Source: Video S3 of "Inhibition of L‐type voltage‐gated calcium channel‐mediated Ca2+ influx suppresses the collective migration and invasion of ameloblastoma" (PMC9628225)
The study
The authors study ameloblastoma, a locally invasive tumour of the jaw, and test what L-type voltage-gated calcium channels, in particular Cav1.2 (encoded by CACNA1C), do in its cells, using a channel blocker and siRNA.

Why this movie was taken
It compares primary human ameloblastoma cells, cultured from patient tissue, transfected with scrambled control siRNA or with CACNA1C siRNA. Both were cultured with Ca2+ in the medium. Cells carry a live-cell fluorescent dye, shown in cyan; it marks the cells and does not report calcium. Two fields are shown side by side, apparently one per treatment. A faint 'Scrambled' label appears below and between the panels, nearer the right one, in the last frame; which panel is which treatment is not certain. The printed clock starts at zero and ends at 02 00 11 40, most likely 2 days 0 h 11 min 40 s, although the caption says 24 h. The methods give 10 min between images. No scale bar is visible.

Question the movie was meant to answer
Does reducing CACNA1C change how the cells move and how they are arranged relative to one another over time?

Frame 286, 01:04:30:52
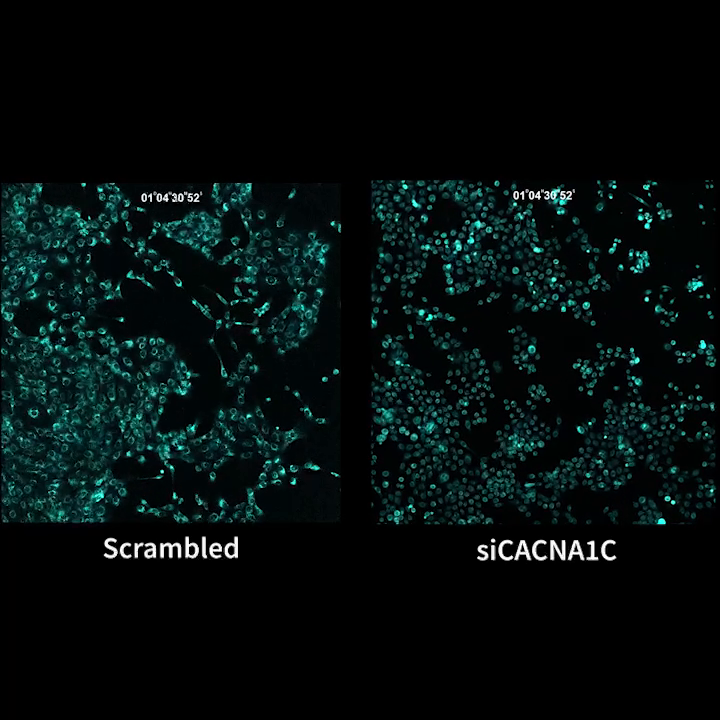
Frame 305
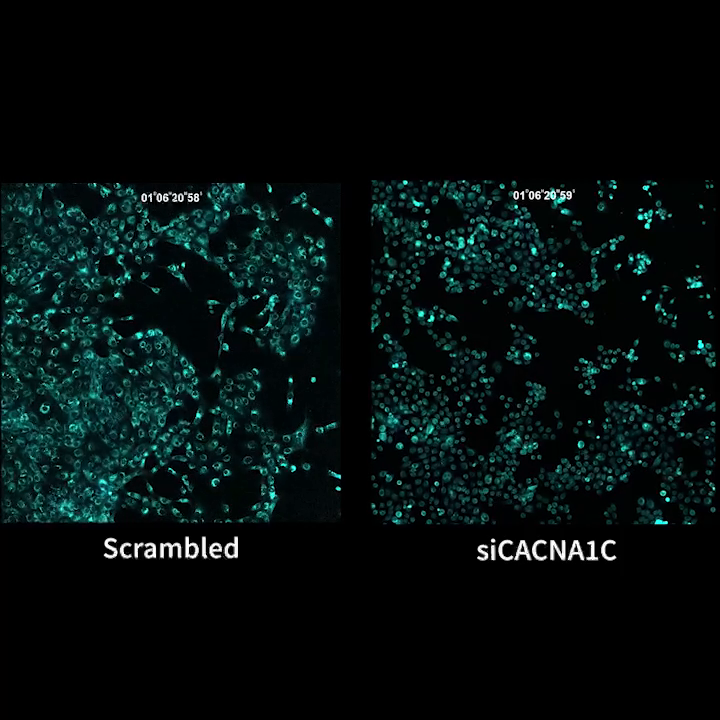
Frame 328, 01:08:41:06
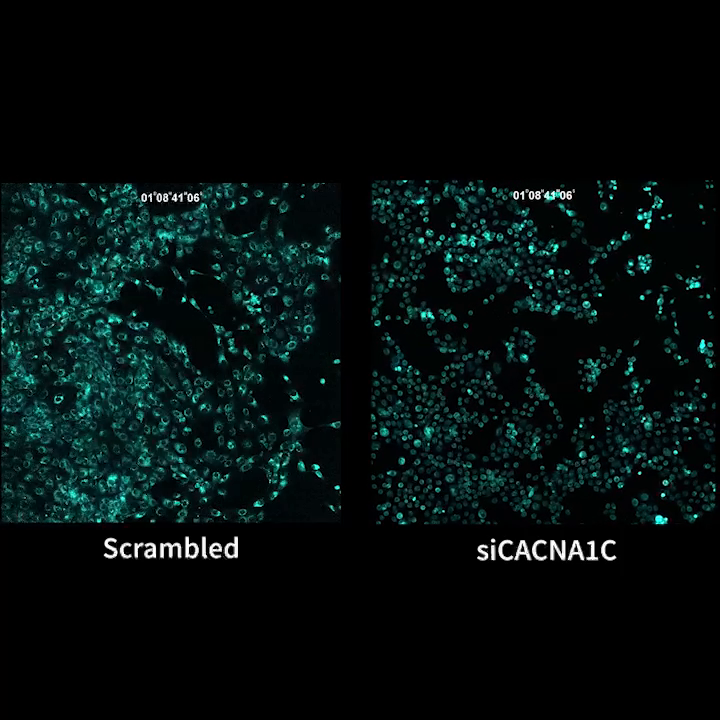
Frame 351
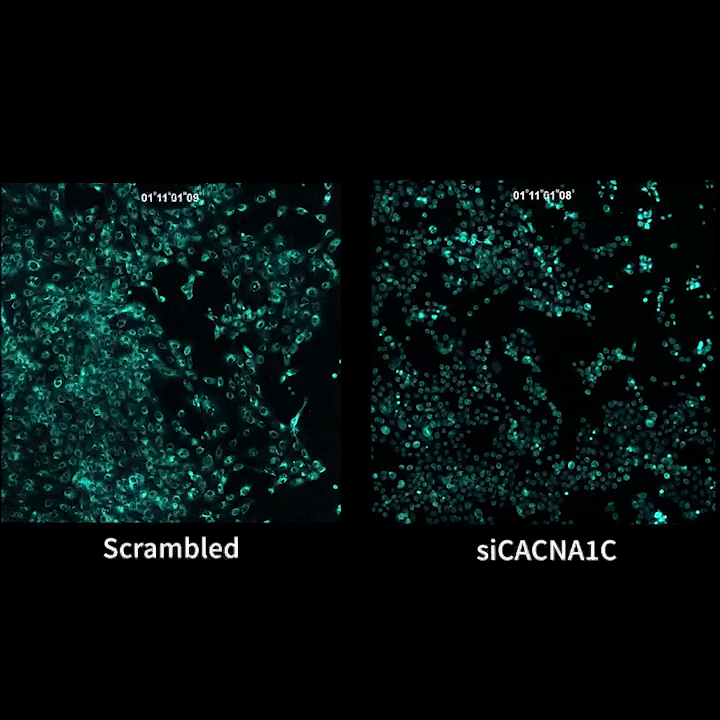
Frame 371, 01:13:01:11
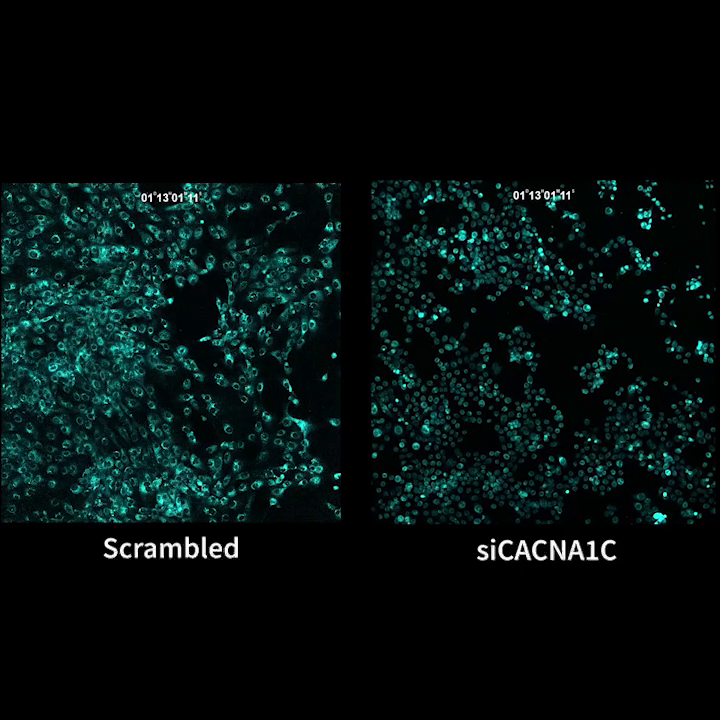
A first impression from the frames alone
A large ring-labelled cell in its own clear zone leads on a continuous path to a bright cluster that becomes a long streak. Seen: from about 28:30 to 37:00 one unusually large, bright, round ring-like cell stays recognisable in the crowded sheet. It has a dark surround that is clearest at about 31-33 h and later mostly fills. It drifts smoothly through the colony. In the next sampled frame, near 38:30, a compact bright cluster sits almost exactly where its path ended. That cluster persists, narrows and is a long thin streak by 48 h. The notes describe the cluster but not the ring cell or the link. Eight hours as a ring is much longer than ordinary mitotic rounding. Inference: it could be a very flat giant or multinucleate cell, a cell lying on the sheet, a cell-in-cell structure, a dying cell whose neighbours gather round it, or a different cell type that later elongates. Continuity between ring and cluster is not proven in the sampled frames.

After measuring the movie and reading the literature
One flat cell compacts, then becomes a streak
Followed frame by frame, one broad, flat-looking cell in a moving tumour-cell sheet lost its dim surround as its neighbours closed in, and was then drawn out as part of a thin bright streak; this was seen once, in one field.

This is one event in one cell, and no marker shows what kind of cell it is or what forces act on it.

In the control sheet of primary ameloblastoma cells, a bright ring in a dark surround drifts through the colony to where a bright cluster, then a streak, later lies. The first reader asked whether these are linked. They very probably are. Tracking through the distinct images carries the ring from the left edge at about 25 h into the cluster, and 9 of 9 back-tracks from f391-f430 return to it. The last leg is weaker: only 2 of 6 back-tracks from f460 and f483 land within 3.6 px. What supports it is sight. The dark nuclear hole narrows to a slit that stays visible in the streak until about f475.

The object itself is ordinary. Perinuclear rings are how cells look with this dye, so eight hours as a ring needs no special explanation. Its ring is within the field's 95th percentile, and its surround is no darker than that of 40 of 118 controls. That surround is about three times brighter than empty gaps, consistent with thin cytoplasm, though haze is possible and a second dim ring lies inside it. The cell moves with its neighbours.

At about 33.5-36 h the dim zone shrinks from about 750 to under 200 square pixels, and neighbours converge: none of 239 control positions moved inward as much. The window was chosen after seeing the event, the controls overlap, and the windows before and after are unremarkable. A separate bright clump meets the ring. Signal nearby more than doubles, more than the cell's own dye would supply, although at least 3 of 118 controls brighten more. From about 41 h the body elongates to an aspect ratio above six. Other streaks were detected in earlier frames, so the shape alone is not unique.

I infer a spread cell compacted among converging neighbours and then drawn out with attached material. Active contraction, passive squeezing, and neighbours overlapping a flat cell cannot be separated without depth or membrane information. Death is less likely, because the body persists about 12 h after the collapse. Stromal identity remains open.

The figure of this experiment shows 0 and 24 h only, and the text read does not describe the event. Large flattened cells are already known in AM-1 cultures; only this cell's followed fate is left as new. The two other movies opened cannot test it. It says nothing about Cav1.2.

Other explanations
1. Unrelated cluster, ring lost: 0.05 for the cluster, 0.15 for the streak. Against: 9 of 9 back-tracks from f391-430 and the visible slit. For: 4 of 6 tracks from f460-483 miss.
2. Debris or a loose cell on top: 0.05. Against: motion locked to neighbours, spread surround, later reshaping.
3. Dying or extruding cell with neighbours closing in: 0.15. For: zone collapse, convergence, narrowing nucleus. Against: the body persists about 12 h after the collapse and elongates, with no fragmentation seen. No death marker.
4. Neighbours crawling over or under a cell that stays flat: 0.15. For: the doubled signal. Not separable without z.
5. Stromal or other cell type: 0.15, compatible with the main account. For: patient-derived culture, spindle cells at the right edge. No marker.
6. Giant or polyploid cell: 0.1; ring size is within the field's 95th percentile.
7. Prolonged mitotic rounding or cell-in-cell: below 0.05. A perinuclear ring is the usual look of cells here; no division seen.
These are not all mutually exclusive and do not sum to one.

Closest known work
Nearest opened: PMC8249789. AM-1 cultures range from small round to large flattened cells, the largest 12 times the smallest; large flat cells are Sox2-low. Same: broad flat cells are ordinary in ameloblastoma culture. Left as new: only the followed fate of one such cell in a moving sheet, which the passages read do not give.
PMC9957731 (opened): time-lapse of polyploid giant cancer cells in ovarian organoids. Same: large cells followed live. Differs: concerns division and polyploidy; no such evidence here.
PMC5715246 (opened; none of my search words matched): ameloblastoma with fibroblasts; bears only on a stromal identity.
PMC11378474 (abstract only): review of jamming and live-cell extrusion under crowding; no extrusion is shown here.
PMC7075903 (abstract only): swirling flows in confluent sheets, which fit passive transport.

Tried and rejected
Hand-drawn path with wrong x positions before f290, replaced by template tracking. Radial-profile search for other clear-zone cells was too lenient and often missed the target; counts not used. Dim-zone area as a rarity test: the target was largest in the sheet at f286 and second at f325, but was not isolated at f345, so not used. Surround darkness does not single it out (rank 40 of 118). Dye conservation as evidence of single-cell retraction was rejected by the doubled signal. My first convergence comparison used few controls per step; redone with flow-carried controls over whole windows. Streak detection uses one threshold and misses faint streaks.

